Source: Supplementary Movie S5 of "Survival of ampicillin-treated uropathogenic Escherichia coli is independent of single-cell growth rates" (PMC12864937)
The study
The authors grow a clinical isolate of uropathogenic E. coli (strain CFT073) in a microfluidic device, expose it to ampicillin, and follow single cells before, during and after the drug to ask how growth state relates to cell fate.

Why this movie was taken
It follows one chamber through two ampicillin exposures separated by a drug-free period. Cells carry a plasmid expressing YFP (green; the authors use loss of fluorescence as their sign of lysis); phase contrast is shown in red. Single panel: the large outer circle is the SU-8 microchamber, the small inner circle a pillar supporting the overlying membrane. LB medium flows constantly; 50 µg/ml ampicillin is added at 100-348 min and again at 500-560 min ("AMP" label). The clock runs from 144 to 560 min, so the first frame is already in drug; one frame every 4 min. The white arrow was added by the authors to mark a cell of interest. Scale bar 10 µm (printed "10 uM").

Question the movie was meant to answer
How do the cells in the chamber behave during the first exposure, the drug-free interval and the second exposure?

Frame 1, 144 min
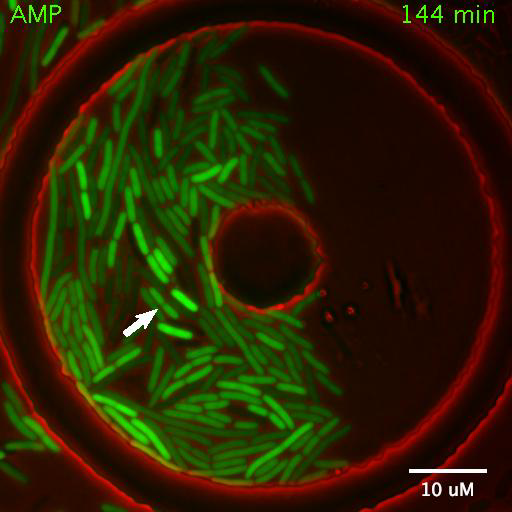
These uropathogenic E. coli live as a crowded population in a thin microchamber, fed by constantly flowing LB. Each cell withstands its turgor pressure with a mesh of peptidoglycan, which it must cut and re-crosslink to elongate and to build septa. Ampicillin acylates the penicillin-binding proteins that do the crosslinking, while cutting continues. In growing E. coli the wall then fails and the cell bursts, so killing generally tracks growth rate. Cells that build little wall can outlast the drug, but in another E. coli strain most ampicillin survivors from exponential cultures had been growing beforehand (PMC12074638). The experiment asks which cells lyse, which survive, whether survivors regrow without drug, and how they or their descendants meet a second dose.

Now, 44 min into the first exposure, most of the population still holds its cytoplasm: packed rods, mostly about 3–5 µm long, retain YFP on one side of the chamber. A few much longer cells along the outer wall may be filaments with blocked septation, although end-to-end neighbours could look similar. YFP varies several-fold between cells, probably reflecting plasmid copy number or expression, and is not in itself a measure of viability. Non-fluorescent remnants beside the pillar may be lysed cells, but their origin was not seen. The arrow marks the junction of two moderately fluorescent units, each only about 2.6 µm long. They are probably newborn sisters or the halves of one nearly divided cell. Their growth before the drug is not shown.

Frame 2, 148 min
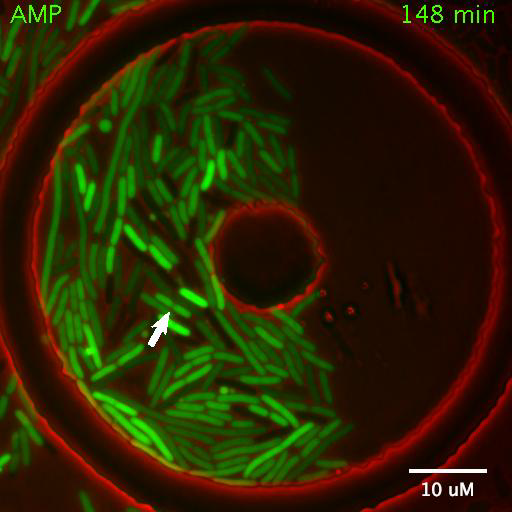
The first cells are now losing wall integrity, 48 min into the drug. Near the outer wall one cell's contents have become a YFP-filled sphere, as expected when the peptidoglycan no longer enforces a rod and turgor pushes the membrane out. Small fluorescent blebs elsewhere in the pack, including a bulge on the side of one rod, probably mark local breaches where the membrane herniates before the cell bursts. In other E. coli, beta-lactam bulges often precede lysis by minutes; here that outcome is still to be seen.

Several dark, rod-shaped gaps have opened among the fluorescent cells, consistent with recent lysis and YFP leakage, although some dark spaces were there before. Neighbours have shifted and rotated, probably as lost turgor and continuing growth change the packing. Most cells remain intact, so failure is scattered rather than synchronous. The arrowed cell and its end-to-end partner keep their YFP and rod shape, with no clear elongation over these 4 min.

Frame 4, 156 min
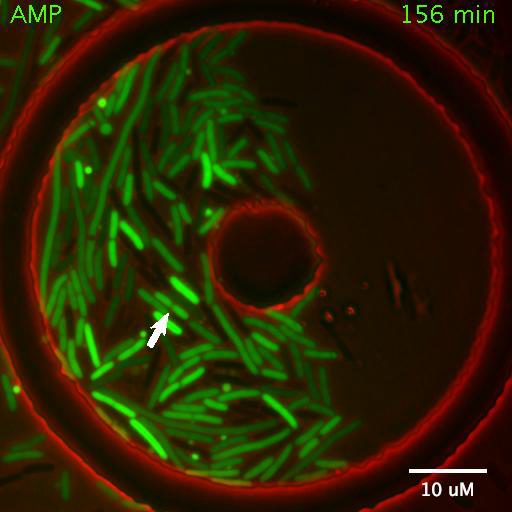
Wall failure is spreading through the population, 56 min into the drug, and one complete sequence is visible. A bright rod toward the outer wall is intact at 148 min, carries a bright bleb at 152 and is gone by 156, leaving only a small YFP sphere. Membrane has probably herniated through a local wall breach, and turgor then burst the cell within minutes. Bright cells along the lower wall also lose YFP, as does a dim cell at the pack's open edge, so expression level does not obviously protect. That dim cell apparently leaves a dark rod-shaped ghost, suggesting that much of its sacculus outlasts the cytoplasm.

Bulging is not always immediately terminal: the large sphere near the outer wall still holds YFP. The rod I described with a side bulge persists without it, so the bulge may have belonged to a lysing neighbour. The arrowed cell and its partner stay intact without clear elongation, consistent with slow wall synthesis but too brief to establish it.

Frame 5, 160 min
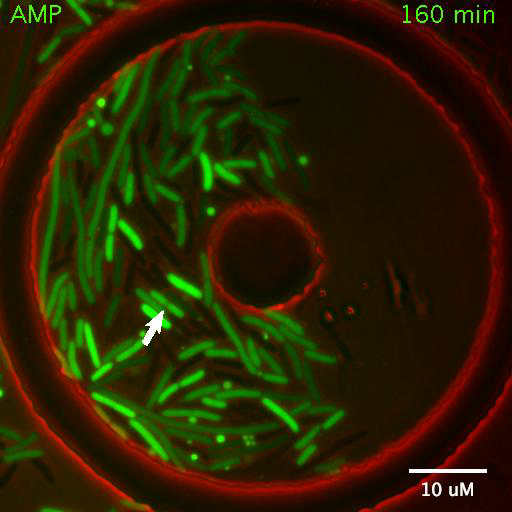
Lysis is accelerating 60 min into the drug: at least half a dozen cells lose their YFP in these 4 min, more than in earlier intervals. Beside the pillar, a rod that carried a bleb at 156 min has vanished, leaving only a YFP sphere, which repeats the bulge-then-burst sequence. The membrane probably herniates through a wall breach and reseals around some cytoplasm as the rest escapes. A long cell near the lower wall is largely gone, with spheres and a cluster of tiny vesicles close by, probably its resealed membrane fragments. Elsewhere YFP rods become dark rods, so much of the sacculus again seems to survive the breach.

The large sphere near the outer wall still holds YFP, so lost shape and lost membrane integrity can be separated by over 10 min. Several long cells remain intact, so length alone does not fix the timing. The arrowed cell and its partner persist without clear elongation, while a dim neighbour just beyond them loses its YFP.

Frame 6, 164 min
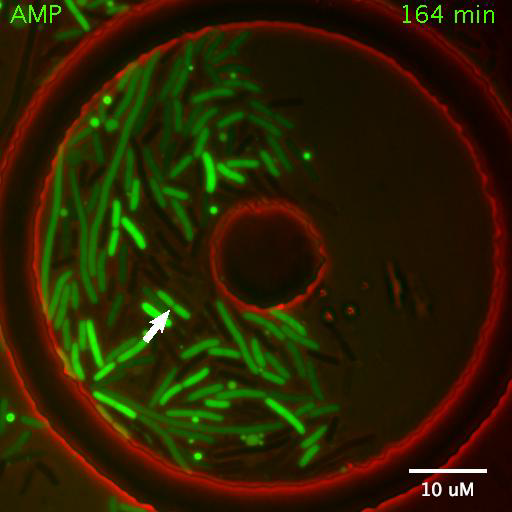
Wall failure continues 64 min into the drug, though this interval takes fewer cells than the last, and it now empties the arrowed pair's surroundings. The very bright rod between the pair and the pillar loses all its YFP within 4 min, as does a dim cell along the pillar. Neither had an obvious bulge at 160 min, so any herniation was brief or the wall tore directly. A bright rod at the lower wall also disappears, and cells at the pack's open edge turn into dark, rod-shaped ghosts.

A dimmer rod beside the pair fades without vanishing, perhaps leaking through a small breach or caught partway through lysis. Small YFP spheres appear elsewhere, while one near the lower wall disappears next to the vesicle cluster, which now contains a larger body, suggesting that resealed membranes are rearranging or fusing.

The arrowed cell and its partner keep their YFP, shape and length. Because immediate neighbours share nearly the same drug and medium, their survival probably reflects cell physiology rather than shelter from ampicillin, though chance in lysis timing remains possible.

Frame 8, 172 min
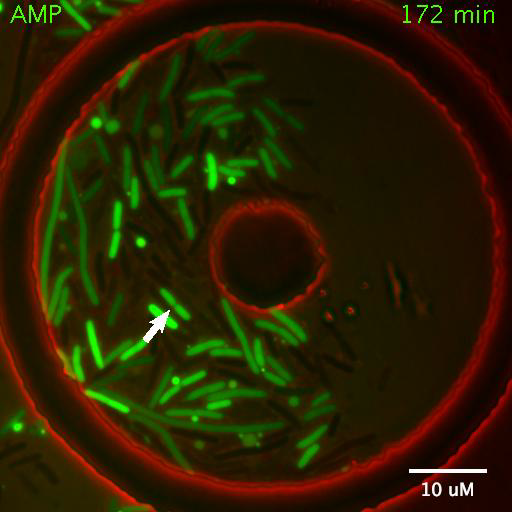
Lysis has now reached some of the long cells. By 172 min, 72 min into the drug, at least two that ran from the outer wall deep into the pack have lost their YFP, while two others nearby persist. Great length therefore neither prevents lysis nor sets its timing.

A bright rod between the arrowed pair and the outer wall repeats the bulge-then-burst sequence: intact at 164 min, it bulges from its side at 168, and by 172 only a YFP sphere remains. Near the lower wall, a new sphere sits at the junction of two end-to-end rods that still hold YFP. This may be herniation at a division site, where beta-lactam bulges often form in other E. coli, though it could have come from another cell. Several earlier spheres have vanished, so these resealed membranes are often short-lived.

The faded rod beside the arrowed pair was already gone at 168 min, so its dimming did precede lysis. The arrowed pair remains intact, without clear elongation.

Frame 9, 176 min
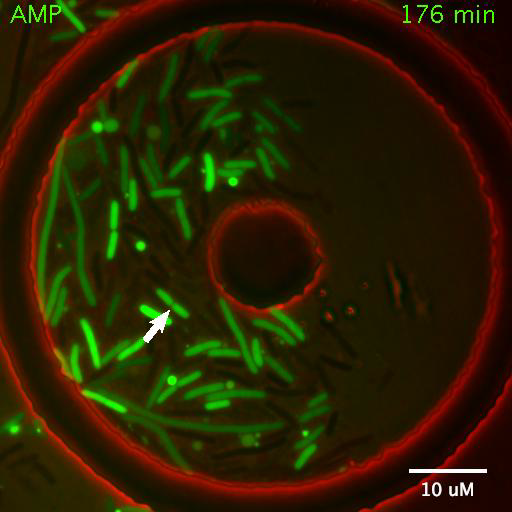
Wall failure continues to pick off scattered cells 76 min into the drug, and one bulge is now caught growing. The YFP sphere at the junction of the two end-to-end rods near the lower wall has enlarged while both rods dim slightly. That supports herniation at their division site over a stray vesicle. Turgor is probably pushing cytoplasm out through the weakened septal wall, perhaps from both cells if they are still connected.

Just below them, a rod with a small bleb at 172 min has lost its YFP, and the bleb went with it, so rupture does not always leave a resealed sphere. At the pack's open edge, another rod has gained a bright sphere and dimmed, probably an earlier stage of the same process. A few dim cells by the upper wall and one below the pillar disappear without an obvious preceding bulge.

The arrowed pair stays intact with no clear elongation, as do the remaining long cells.

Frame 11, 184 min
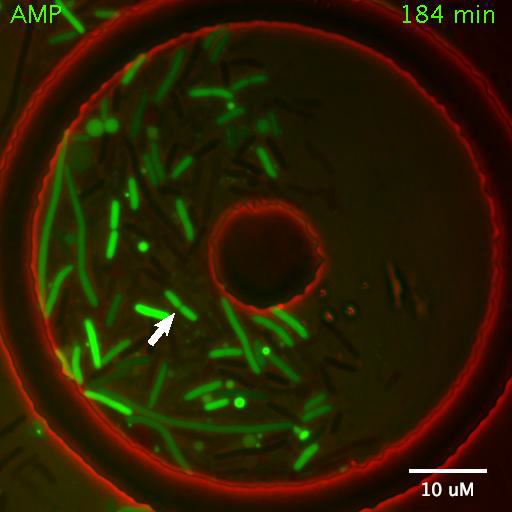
Lysis is now clearing whole neighbourhoods 84 min into the drug. Above the pillar, most of the remaining cluster loses its YFP in 8 min, including its brightest rod and a nearby sphere. The two end-to-end rods near the lower wall go dark together with their enlarged bulge by 180 min, which supports a shared breach at the division site, perhaps with their cytoplasms still joined. The bulging rod at the open edge also empties into its sphere, which grows and then becomes irregular. Nearby, another sphere appears at 180 min and enlarges by 184 beside a short intact rod; the longer rod next to it dims meanwhile and may be its source.

Near the outer wall, a compact bright sphere swells and dims while staying sealed, probably as water enters and dilutes its YFP.

The arrowed pair drifts toward the pillar, its length unchanged, and a bright rod nearby disappears. With most neighbours gone, slow wall synthesis in the pair becomes more plausible but remains unproven.

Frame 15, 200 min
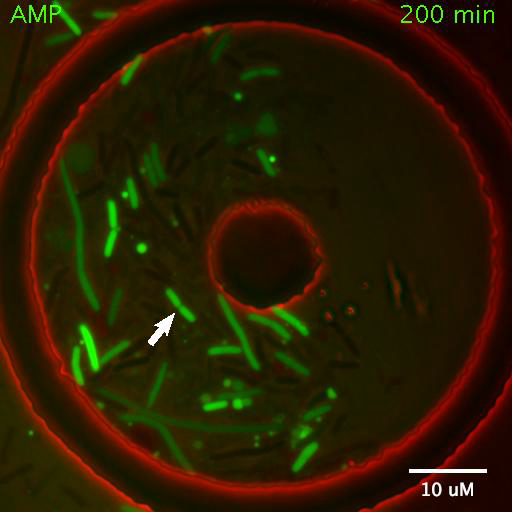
Ampicillin keeps thinning the population 100 min into exposure. Losses are heaviest in the first 4 min, when the bright rod touching the arrowed pair and several rods above and beside the pillar go dark, then become more scattered as fewer cells remain.

The breach can be slow to become fatal. A rod beside the pillar carries a small bleb from 188 to 196 min before losing its YFP by 200, leaving only the faint bleb. A very bright rod near the outer wall has kept a side bleb throughout, so its wall may be locally breached while most of its envelope still holds. The rod above the pillar gains a bright sphere and dims by 200.

Of the neighbouring long cells, a curved one empties by 196 and the one along the outer wall by 200. The longest lower one fades gradually, perhaps through slow leakage or dilution.

The arrowed pair keeps its YFP without clear elongation, now outlasting nearly all its immediate neighbours. That fits slow wall synthesis, but only regrowth without drug would show viability.

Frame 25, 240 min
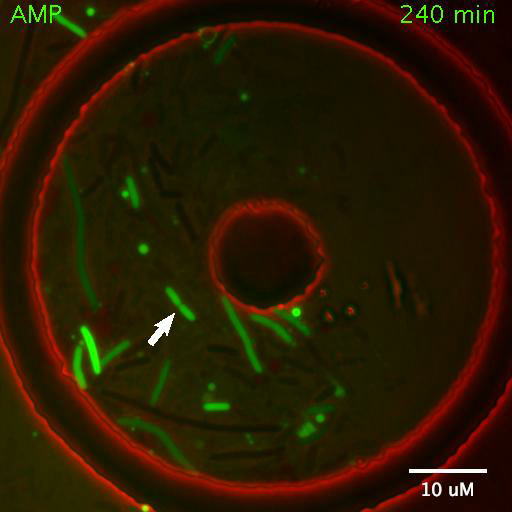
The population is settling from rapid lysis into a small, persistent remainder, 140 min into the drug. Most losses come by about 228 min, including the end-to-end bright rods near the outer wall and a rod below the pillar that leaves a dark ghost. The longest lower cell empties by 204 min while its filament-shaped sacculus remains, so its slow fading did precede lysis. In the same interval a YFP sphere over 2 µm wide appears alongside it, then dims and is almost gone by 228, probably this cell's cytoplasm in resealed membrane that later leaks. Beside the lower wall, a bright rod is replaced by a YFP sphere that swells by 220 and is gone by 228.

Failure has slowed but not stopped: a rod against the pillar forms a sphere by 232 that grows as the rod dims, as cytoplasm probably passes into the bulge.

The arrowed pair holds its length at 5.2–5.4 µm over 96 min of observation, when freely growing E. coli in LB would divide repeatedly, so it builds little net wall under the drug. Whether that arrest preceded the drug or was a response to it is not shown; elsewhere, some growing cells arrested only on exposure (PMC12074638). Other remaining rods also show no obvious elongation, and two dim long cells along the outer wall remain, so not all of those had emptied. Dormancy and death without lysis still look alike.

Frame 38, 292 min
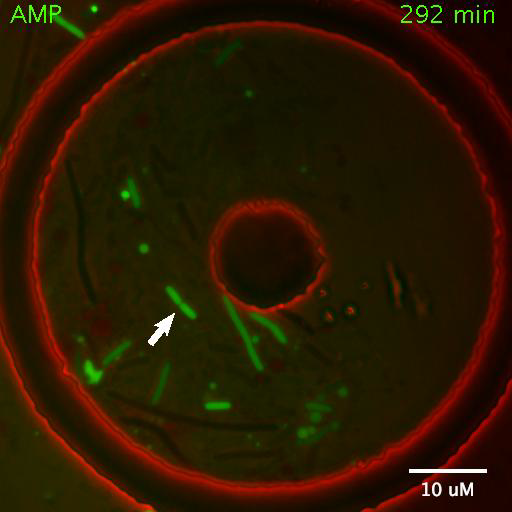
The remaining cells keep failing, but slowly: by 292 min, 192 min into the drug, only a sparse set of intact rods is left. Both dim long cells along the outer wall empty. The lower one bursts by 248 min, leaving a YFP patch that disperses over the next several minutes, while the other fades gradually and is dark by 276. Their filament-shaped sacculi remain, so late survival had not meant lasting tolerance.

Near the outer wall, a small sphere forms by 248 min between the very bright rod and its neighbour at the wall. It enlarges as the neighbour empties by 260, then brightens as the bright rod vanishes by 264, so which cell it herniated from is uncertain. It later becomes irregular but keeps its YFP, probably membrane resealed around cytoplasm. The bulging rod at the pillar loses its sphere by 256 and leaves a ghost. Farther up, a rod dims as its attached sphere brightens, suggesting cytoplasm is moving into it.

The arrowed pair and most other survivors hold their length and YFP, consistent with arrested growth, though viability remains untested.

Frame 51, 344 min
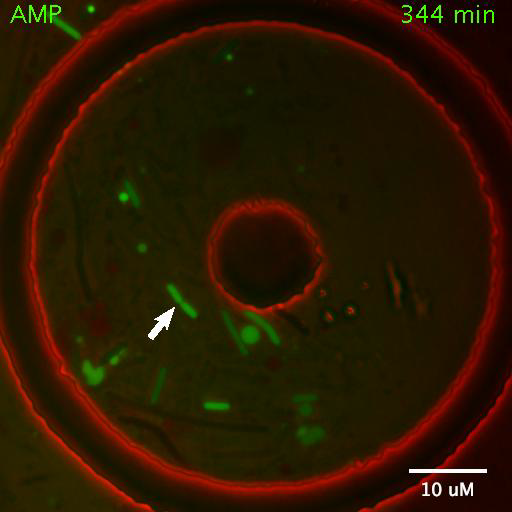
Ampicillin still slowly breaches the few remaining cells 244 min into exposure, and the clearest failure now drains a cell rather than bursting it. The long rod running from the pillar is intact at 316 min, but by 320 it has dimmed while the small sphere beside it has enlarged. By 344 the sphere is over 2 µm wide and the YFP-filled rod has shrunk from about 10 to 6 µm. Cytoplasm is probably flowing through a wall breach into a sealed membrane bulge, while the remaining protoplast retracts or the slackened sacculus shortens.

A rod near the outer wall gains a bleb by 300 min and dims as bright bodies form along it. The dim cell at the top of the chamber gains a bright side sphere by 340 and fades, yet keeps its full rod length, so its wall is breached locally and has not collapsed.

The arrowed pair, the bright lower rod and the curved rod at the pillar keep their YFP without clear elongation. The pair has now held its length for 200 min, strongly suggesting arrested growth under the drug; drug removal, 4 min away, can test viability.

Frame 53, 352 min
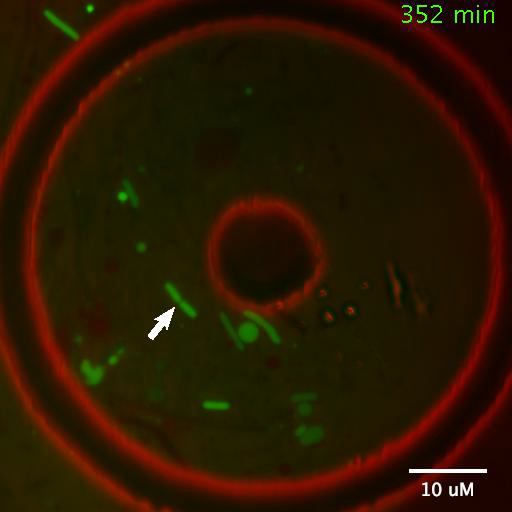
Ampicillin has just left the medium, but wall damage done under the drug is still playing out. The dim rod between the arrowed pair and the lower wall is intact at 344 min, broad and diffuse by 348 and only a faint patch by 352. Its loss began with drug still present, probably as the weakened wall gave way and the membrane spread before leaking. At the pillar, the draining rod shortens further, from about 6 to 5 µm, beside its large sphere, so its protoplast is probably still retracting. The breached cell at the top of the chamber now loses both its sphere and its remaining YFP, leaving a dark, rod-shaped ghost, so its sacculus outlasts its cytoplasm. Fainter dark ghosts elsewhere at 352 may only reflect a focus shift.

The arrowed pair, the bright lower rod and the curved rod at the pillar keep their YFP and length. Four minutes is too short to judge recovery: even viable cells may need time to resume metabolism and replace acylated penicillin-binding proteins before elongating.

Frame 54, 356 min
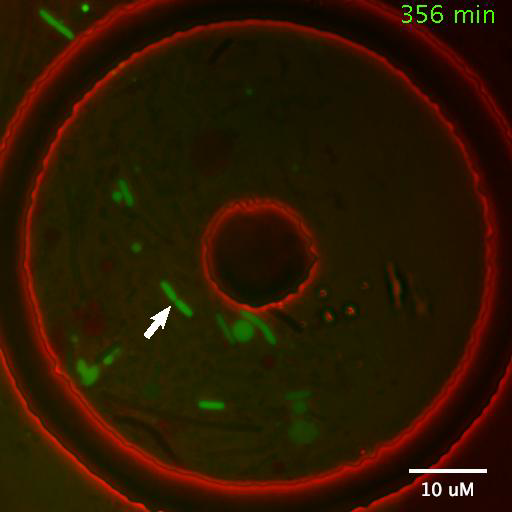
Damage from the first exposure is still playing out 8 min after drug removal, and no survivor has clearly resumed growth. At the pillar, the draining rod's YFP-filled part shortens again, from about 5 to 4 µm, while its large sphere stays sealed, so the protoplast is probably still retracting as cytoplasm moves into the bulge. Near the lower wall, an irregular YFP body rounds into a broader, dimmer disc, probably as resealed membranes merge or relax and water dilutes their contents.

The filament-shaped sacculi by the lower wall are distinct again, so their fading at 352 min was a focus effect and not loss of the wall. Near the outer wall, a dark rod-shaped remnant now shows beside the row of bright bodies, consistent with that cell's cytoplasm having broken up or herniated from a persisting sacculus.

The arrowed pair is about 0.2 µm longer than at drug removal, slightly beyond its earlier scatter, while the bright lower rod keeps its length. This may be the first sign of renewed elongation, but one small step cannot establish it. The curved rod also keeps its YFP.

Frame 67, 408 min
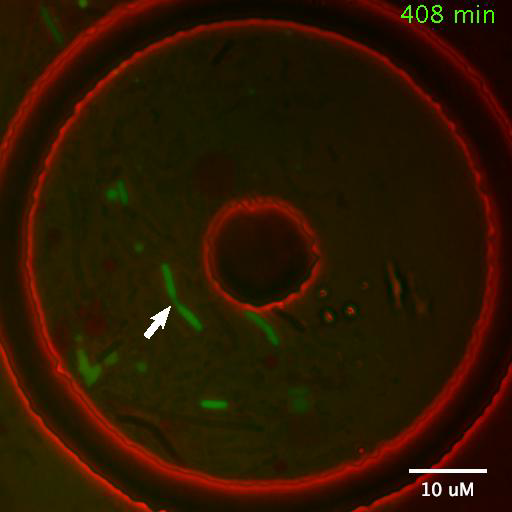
The arrowed pair has resumed growth without ampicillin, which shows that it survived the first exposure alive. After holding about 5.4 µm for 200 min under drug, it has lengthened to 6.0 µm by 364 min, only 16 min after drug removal, then to 6.3 µm by 372 and about 10 µm by 408. The short lag probably covers replacing acylated penicillin-binding proteins, and suggests metabolism had not shut down deeply. Both units elongate similarly and bend at their shared junction, as expected of sisters held only at their poles. Their YFP dims somewhat, perhaps diluted by growth.

The bright lower rod and the curved rod at the pillar keep their YFP but do not clearly elongate, so an intact envelope does not predict prompt regrowth; they may be dead, or dormant with a longer lag.

At the pillar, the draining rod and its large sphere persist to 372 and vanish together by 376, supporting one connected membrane compartment. The dim disc near the lower wall is almost gone by 360.

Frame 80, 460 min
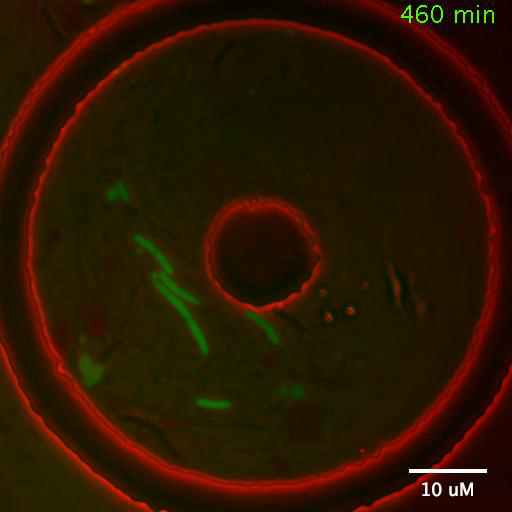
The arrowed pair has moved from elongation to proliferation, so these survivors can complete a cell cycle. Their combined length rises from about 10 µm to 24 µm in 52 min, an average doubling time near 40 min. The upper cell divides by 444 min, and its inner daughter slides alongside the lower cell, as growing rods do when end-to-end pushing buckles the chain. The lower cell reaches about 12 µm with only a faint gap forming along it, so septation probably lags elongation there. YFP falls far less than growth alone would dilute it, implying renewed protein synthesis.

The bright lower rod now lengthens too, from about 3.4 to 4.4 µm: my option of dormancy with a longer lag fits it, not death. The curved rod at the pillar still does not grow. Small dim YFP bodies near the outer wall disappear, and a rod outside the chamber becomes a dark ghost, so losses continue without drug.

Renewed wall synthesis should make the growing lineage vulnerable again, which the second dose can test.

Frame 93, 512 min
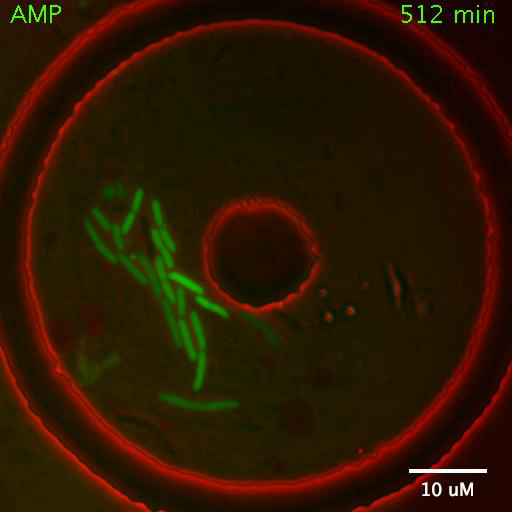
The survivors have rebuilt a fast-growing microcolony, then met ampicillin again while actively making wall. The long lower cell of the arrowed pair has separated by 468 min, confirming delayed septation. Repeated divisions give about 20 rods by 512, and total length rises from 24 to nearly 80 µm, a doubling time near 30 min. One rod near the pillar brightens from about 484 min and divides by 500 into two bright sisters, which probably share high plasmid copy number or expression.

Growth and cell separation continue after the drug arrives at 500 min, as existing crosslinks can still carry the load. Most cells keep their YFP without obvious bulges, but a dark rod now replaces an apparently fluorescent one within the colony, probably an early lysis only 12 min in.

The late-recovering lower rod lengthens from 4.4 to about 10 µm without visible division, a filament that began forming before the second dose. The curved rod at the pillar fades without ever growing, favouring death with slow leakage.

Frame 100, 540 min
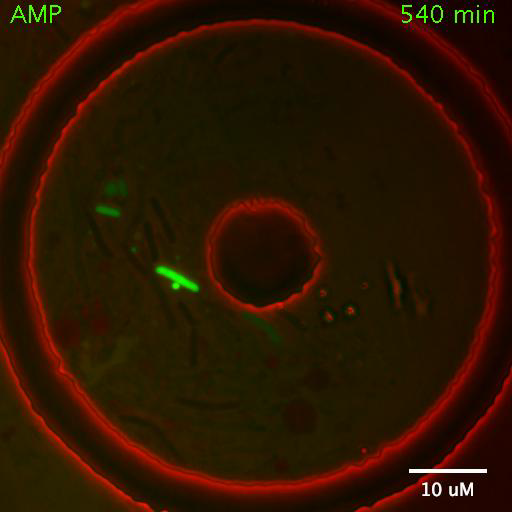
Ampicillin is destroying the regrown lineage while it is fastest-growing: of about 20 rods plus the filament, only two bright, rod-shaped cells remain 40 min into the second dose. The lineage's earlier survival was therefore not stably inherited, which argues for a transient state over resistance. At a similar labelled time in the first dose most of the crowded population was intact, but never-exposed populations in two companion movies began lysing about 12–16 min into the drug, much as here. The first dose's slow onset may thus reflect drug arrival or crowding as well as growth state.

The late-recovering filament and two lower rods empty by 516 min, then lysis sweeps most of the upper colony by 528, leaving many rod-shaped ghosts. Two end-to-end rods carry a bright junctional sphere from 524 to 536 and go dark together by 540, again suggesting a shared breach at the division site.

The brightest rod lengthens from about 4.7 to 6 µm, then acquires a side sphere at 540, probably its own herniation; its bright sister has already lysed. The short outer rod shows little elongation and no bulge, perhaps reflecting slower growth.

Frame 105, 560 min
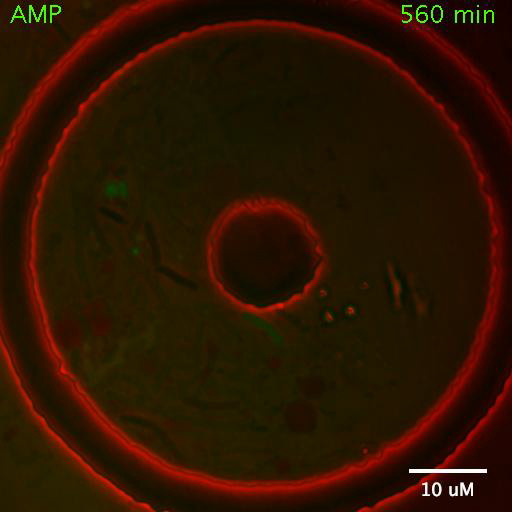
Ampicillin has now eliminated the regrown lineage: both remaining rod-shaped descendants lose their YFP between 540 and 544 min, 40–44 min into the second dose. The brightest rod bursts within 4 min of its side sphere being seen and the sphere goes too, so the breach probably opened the whole membrane compartment. The short outer rod empties without an observed bulge, so any slower growth there bought only minutes. Both leave dark, rod-shaped ghosts. No further lysis is visible to 560 min; several older ghosts fade, perhaps as sacculi degrade or lose remaining contents.

The arrowed pair endured over 200 min of the first exposure without growing, yet none of its growing descendants remains. Together these phases support transient tolerance over heritable resistance, although lingering damage from the first dose could contribute. They do not show that the pair was slow-growing before the drug: the authors label it a growing cell, and growing E. coli can arrest in response to ampicillin and later recover (PMC12074638). The curved rod at the pillar keeps faint YFP but never grew, so residual fluorescence there, or in the small bodies near the outer wall, does not demonstrate viability.

